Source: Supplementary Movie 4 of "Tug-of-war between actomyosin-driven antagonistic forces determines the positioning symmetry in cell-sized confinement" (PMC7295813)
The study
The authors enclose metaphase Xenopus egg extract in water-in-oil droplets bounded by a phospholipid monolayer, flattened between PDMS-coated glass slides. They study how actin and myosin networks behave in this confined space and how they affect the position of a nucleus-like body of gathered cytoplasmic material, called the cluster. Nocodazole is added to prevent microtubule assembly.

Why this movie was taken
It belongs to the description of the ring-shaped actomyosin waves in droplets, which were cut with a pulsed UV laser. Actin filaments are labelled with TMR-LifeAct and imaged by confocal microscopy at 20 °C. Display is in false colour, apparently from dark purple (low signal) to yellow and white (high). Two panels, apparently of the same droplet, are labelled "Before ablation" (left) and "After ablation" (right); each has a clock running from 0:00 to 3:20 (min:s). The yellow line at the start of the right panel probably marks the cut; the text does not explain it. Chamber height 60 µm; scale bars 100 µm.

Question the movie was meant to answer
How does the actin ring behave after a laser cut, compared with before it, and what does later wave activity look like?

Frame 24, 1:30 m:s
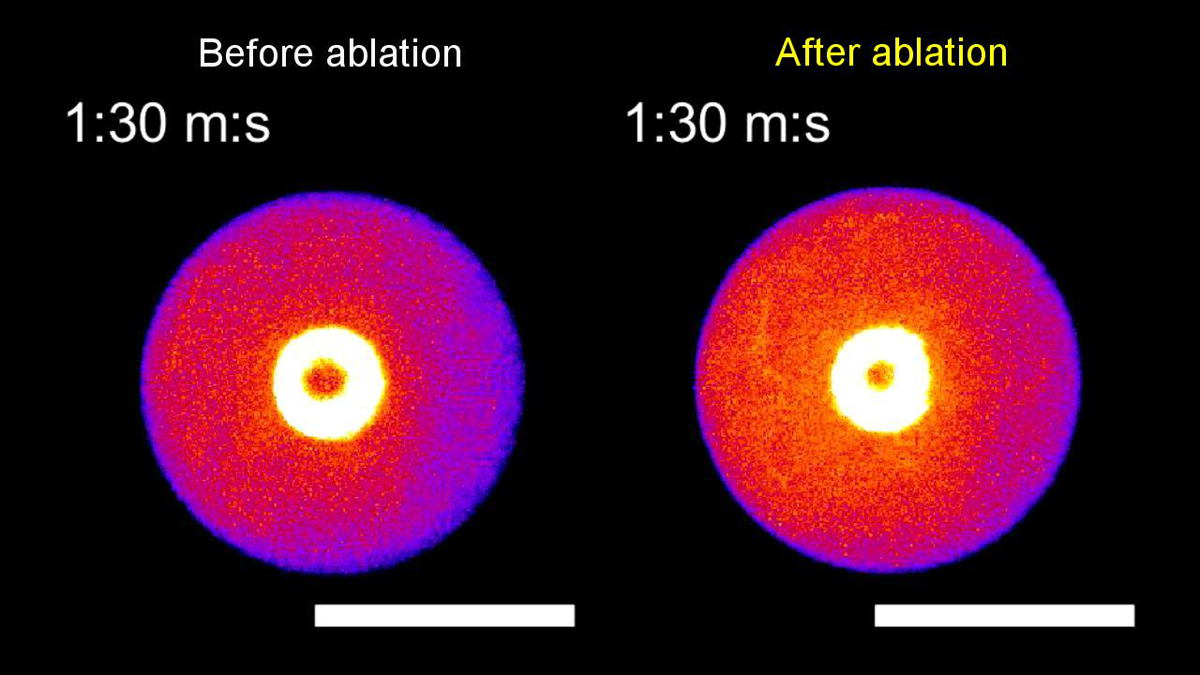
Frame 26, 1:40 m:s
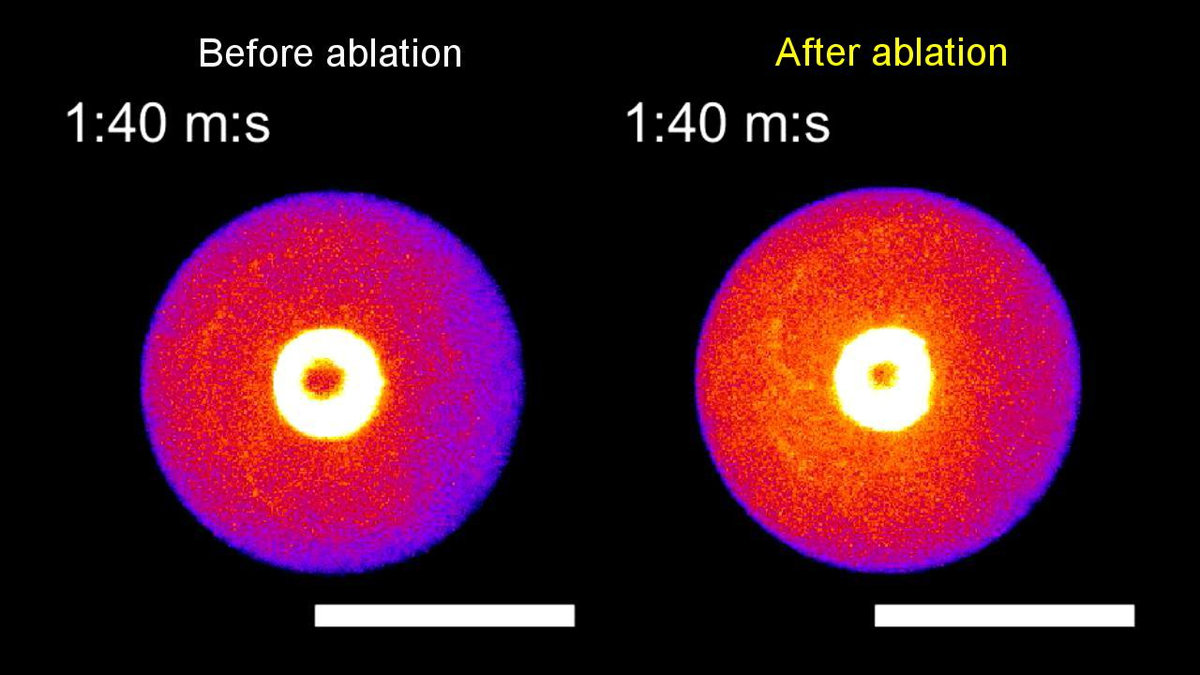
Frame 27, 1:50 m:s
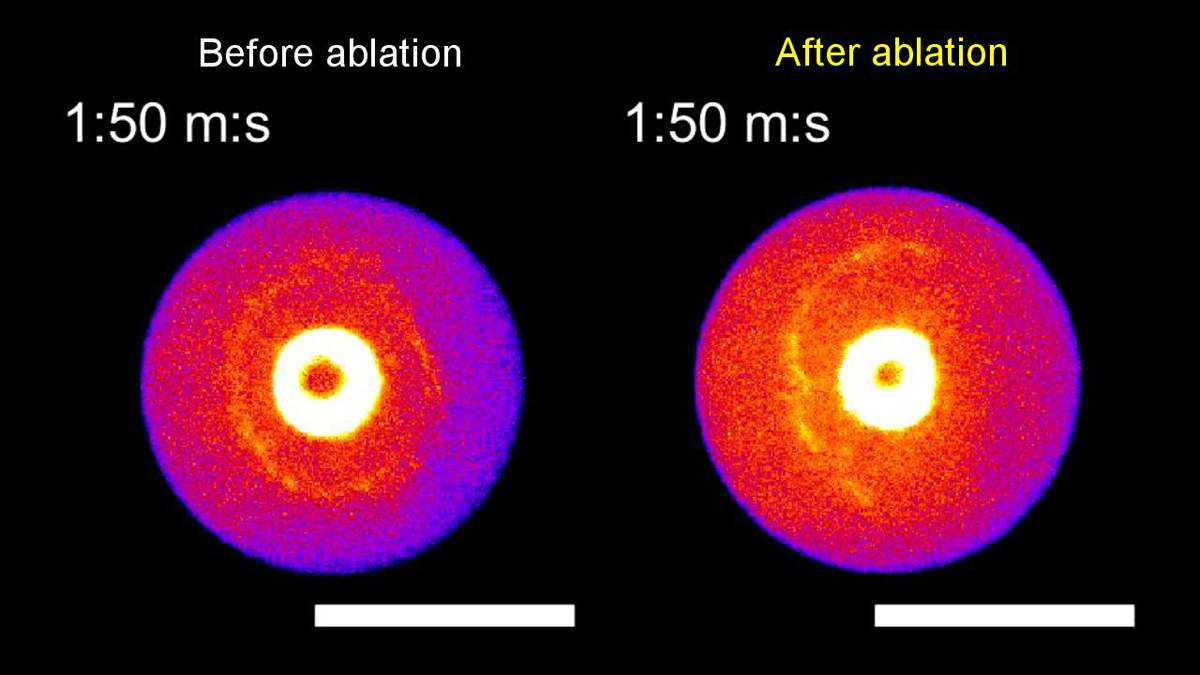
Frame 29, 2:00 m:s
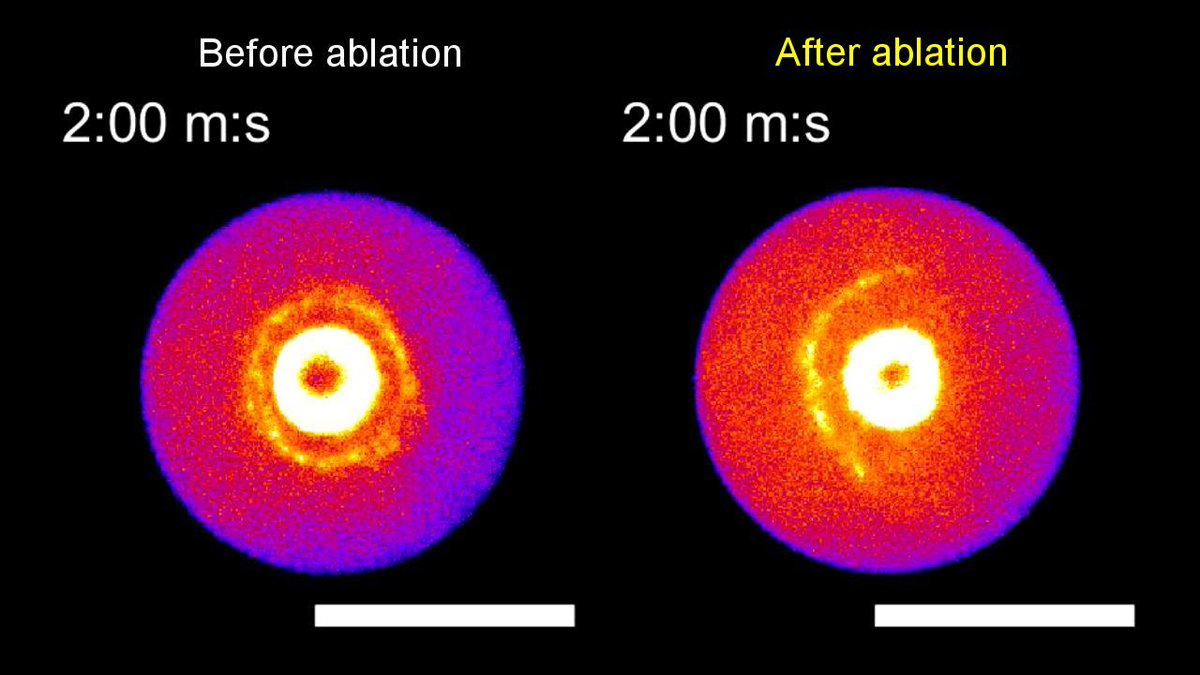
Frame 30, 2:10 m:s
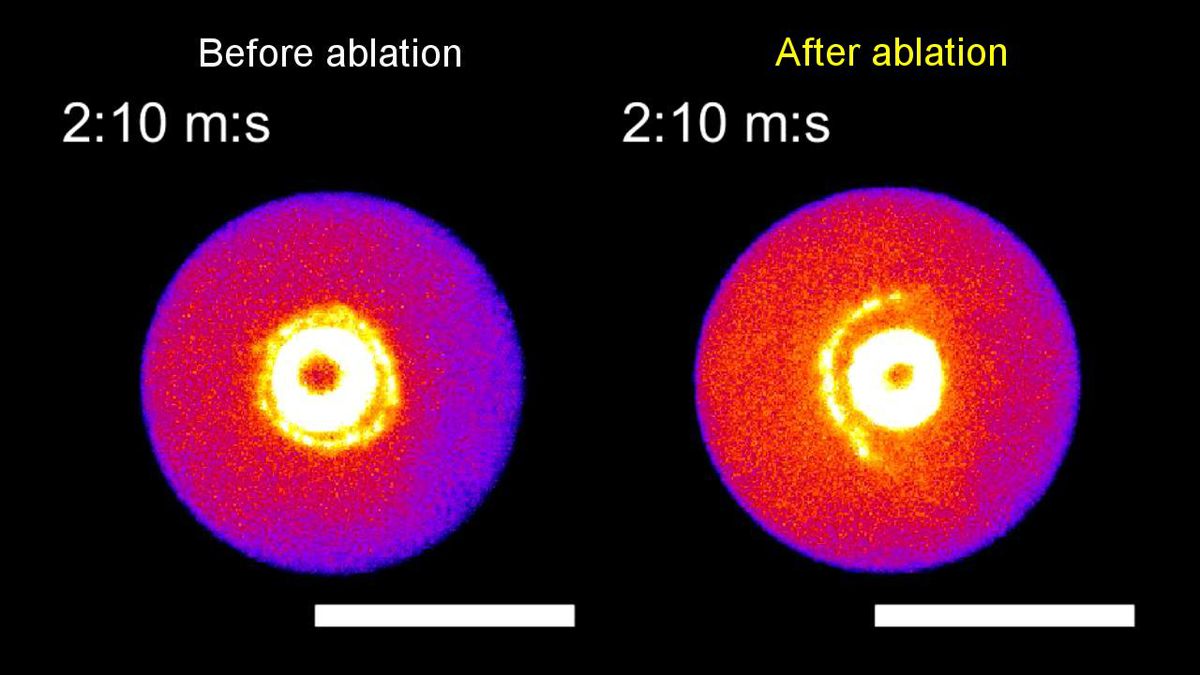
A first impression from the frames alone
The cluster moves toward the cut while the one-sided wave approaches, then reverses as the arc docks. The cluster moves about 6–7 µm toward the cut, away from the advancing arc (1:30–2:10), and stalls at 2:20. By 2:50 its core returns about 3 µm as the arc fuses with the shell. The uncut cluster hardly moves along this axis during its symmetric wave. Drag from a network already attached to the cluster would be expected to draw it toward the richer network, which is the opposite direction. Inference: cytosol driven ahead of the arc may push the cluster, or residual network near the cut may pull it until docking lets the arc pull directly. A sign change at docking would separate a non-contact phase from a contact phase of centring. Caveats: this is one droplet, and saturation means core and shell positions can differ.

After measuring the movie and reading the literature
Organelle cluster shifts away from a one-sided wave
In one laser-cut droplet of frog-egg extract, the organelle cluster moved about 7 µm away from a one-sided actin wave while the wave was still 14–31 µm away, then stalled and drifted back as the wave arrived; whether it was pushed by the wave or pulled from the other side could not be settled.

The displacement is real, in one droplet and one complete post-cut wave. As the left-hand arc closes from 31 to 14 µm, the cluster moves away from it, toward the cut: 7.5 µm by its dark core, 5.8 µm by its outline, from 1:30 to 2:10. It stalls at 2:20, just before visible fusion, and the core drifts back 3.4 µm by 2:50. The droplet boundary is steady and repeated frames were excluded. The cluster ends about 4.5 µm beyond the droplet centre, so 'two phases of centring' is not the right description. The uncut panel moves 2–3 µm per wave, in neither of its two waves toward that side.

Why it moves is not settled. The test that mattered most came out against a confident answer. Movie 12 shows an uncut droplet whose cluster makes an outward stroke and pause in 6 of 6 cycles. By eye the far-side arc runs in during the stroke, and the six-cycle average places it about 19 µm from the cluster at peak speed. But at stroke onset the arc is above its null in 0 of 6 cycles, and bright-field granules follow the cluster outward in only 3 of 6, several times more slowly. That does not favour a simple bulk-flow push. In Movie 5 a similar excursion of 3–4 µm occurs in one uncut wave, toward the nearer arm, and in the cut wave it starts before the laser. Those facts suit a pull as well as a push.

I still put the push by the unbalanced arc slightly ahead (45%) because no bridge or arc is visible on the cut side in Movie 4, and because friction between contracting network and cytosol is established to push an aggregate in this direction (PMC7173961). Pull from the cut side is close behind (35%). A switch exactly at docking is not shown: the stall precedes visible fusion, and in Movie 12 slowing starts at a gap of about 12 µm.

The paper already states that waves push the cluster toward the centre. It uses this movie to show ring tension, and its figure stops at 0:10, so the later shift is not reported in the passages and figures I read. Fig. 4 plots the Movie 12 oscillation without wave position and credits bridges for the outward stroke. What remains new is modest: in one droplet, a wave open on one side carries the cluster past the centre. Tracking arc and cluster together at 1 s intervals in many droplets, with the cut angle varied and tracer beads, would decide between push and pull.

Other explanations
1. Pull from network or bridges on the cut side (35%). For: the paper's bridge model and Movie 14; granules on the arc side do not keep up with the cluster in Movie 12; in Movie 5's uncut wave the cluster goes toward its nearer arm, and in its cut wave motion starts at about 136 s, before the laser at about 151 s. Against: no bridge or arc visible on the cut side in Movie 4 at 1:30–2:10, though faint bridges could be missed and the paper says they are hard to image.
2. Push and pull together, the cut removing the balancing half of the ring (15%). The mean Movie 12 speed curve fits either.
3. Relaxation from the previous docking, unrelated to the arc (3%). Against: leftward relaxation ends at 1:20–1:30 and direction reverses as the arc appears.
4. Artefact of drift, saturation, display or repeated frames (2%). Against: steady boundary; core and outline agree; duplicates removed.

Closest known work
PMC7295813 (source, opened in passages): nearest. Same system; states that waves push the cluster to the centre. Left as new: in one cut droplet the one-sided wave takes the cluster through and beyond the centre, with a stall and return as the arc arrives.
PMC7173961 (Ierushalmi 2020 eLife, opened): Darcy friction between contracting network and cytosol pushes a displaced aggregate back to the centre, away from the side with more network. Same direction rule. Differs: steady flow, magnetic displacement, no waves, no cut.
PMC13639344 (2026 review, opened in passages): waves carry cytoplasmic material to the centre; far-side waves cross the droplet to reach an off-centre cluster; bridges explain outward motion.
PMC7031414: search result only, not opened.

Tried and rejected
My earlier claim that the far-side arc approaches during the whole outward stroke in 6 of 6 cycles is withdrawn: arc positions in a check near onset were at noise level, and a check did not detect the arc at onset in any cycle. My earlier claim that granules move with the cluster in both phases is narrowed: outward 3 of 6 cycles, inward 5 of 6, always no faster than the cluster; a check had tested one cycle only, with few matches at peak speed. Near-side wave with the inward stroke: seen by eye on one kymograph; the automated near-side feature sits at a fixed 12–19 µm from the cluster and looks like a filter residue, so it is not used. ROI cross-correlations in a check are confounded by the cluster halo. Saturated outline rejected as sole tracker after 2:20. Movie 5 positions are relative to the droplet because of stage shifts; its scale was estimated from the bar on the contact sheet. Movie 2 tracking locked on to the scale bar. 'Uncut cluster hardly moves' rejected: it moves 2–3 µm.

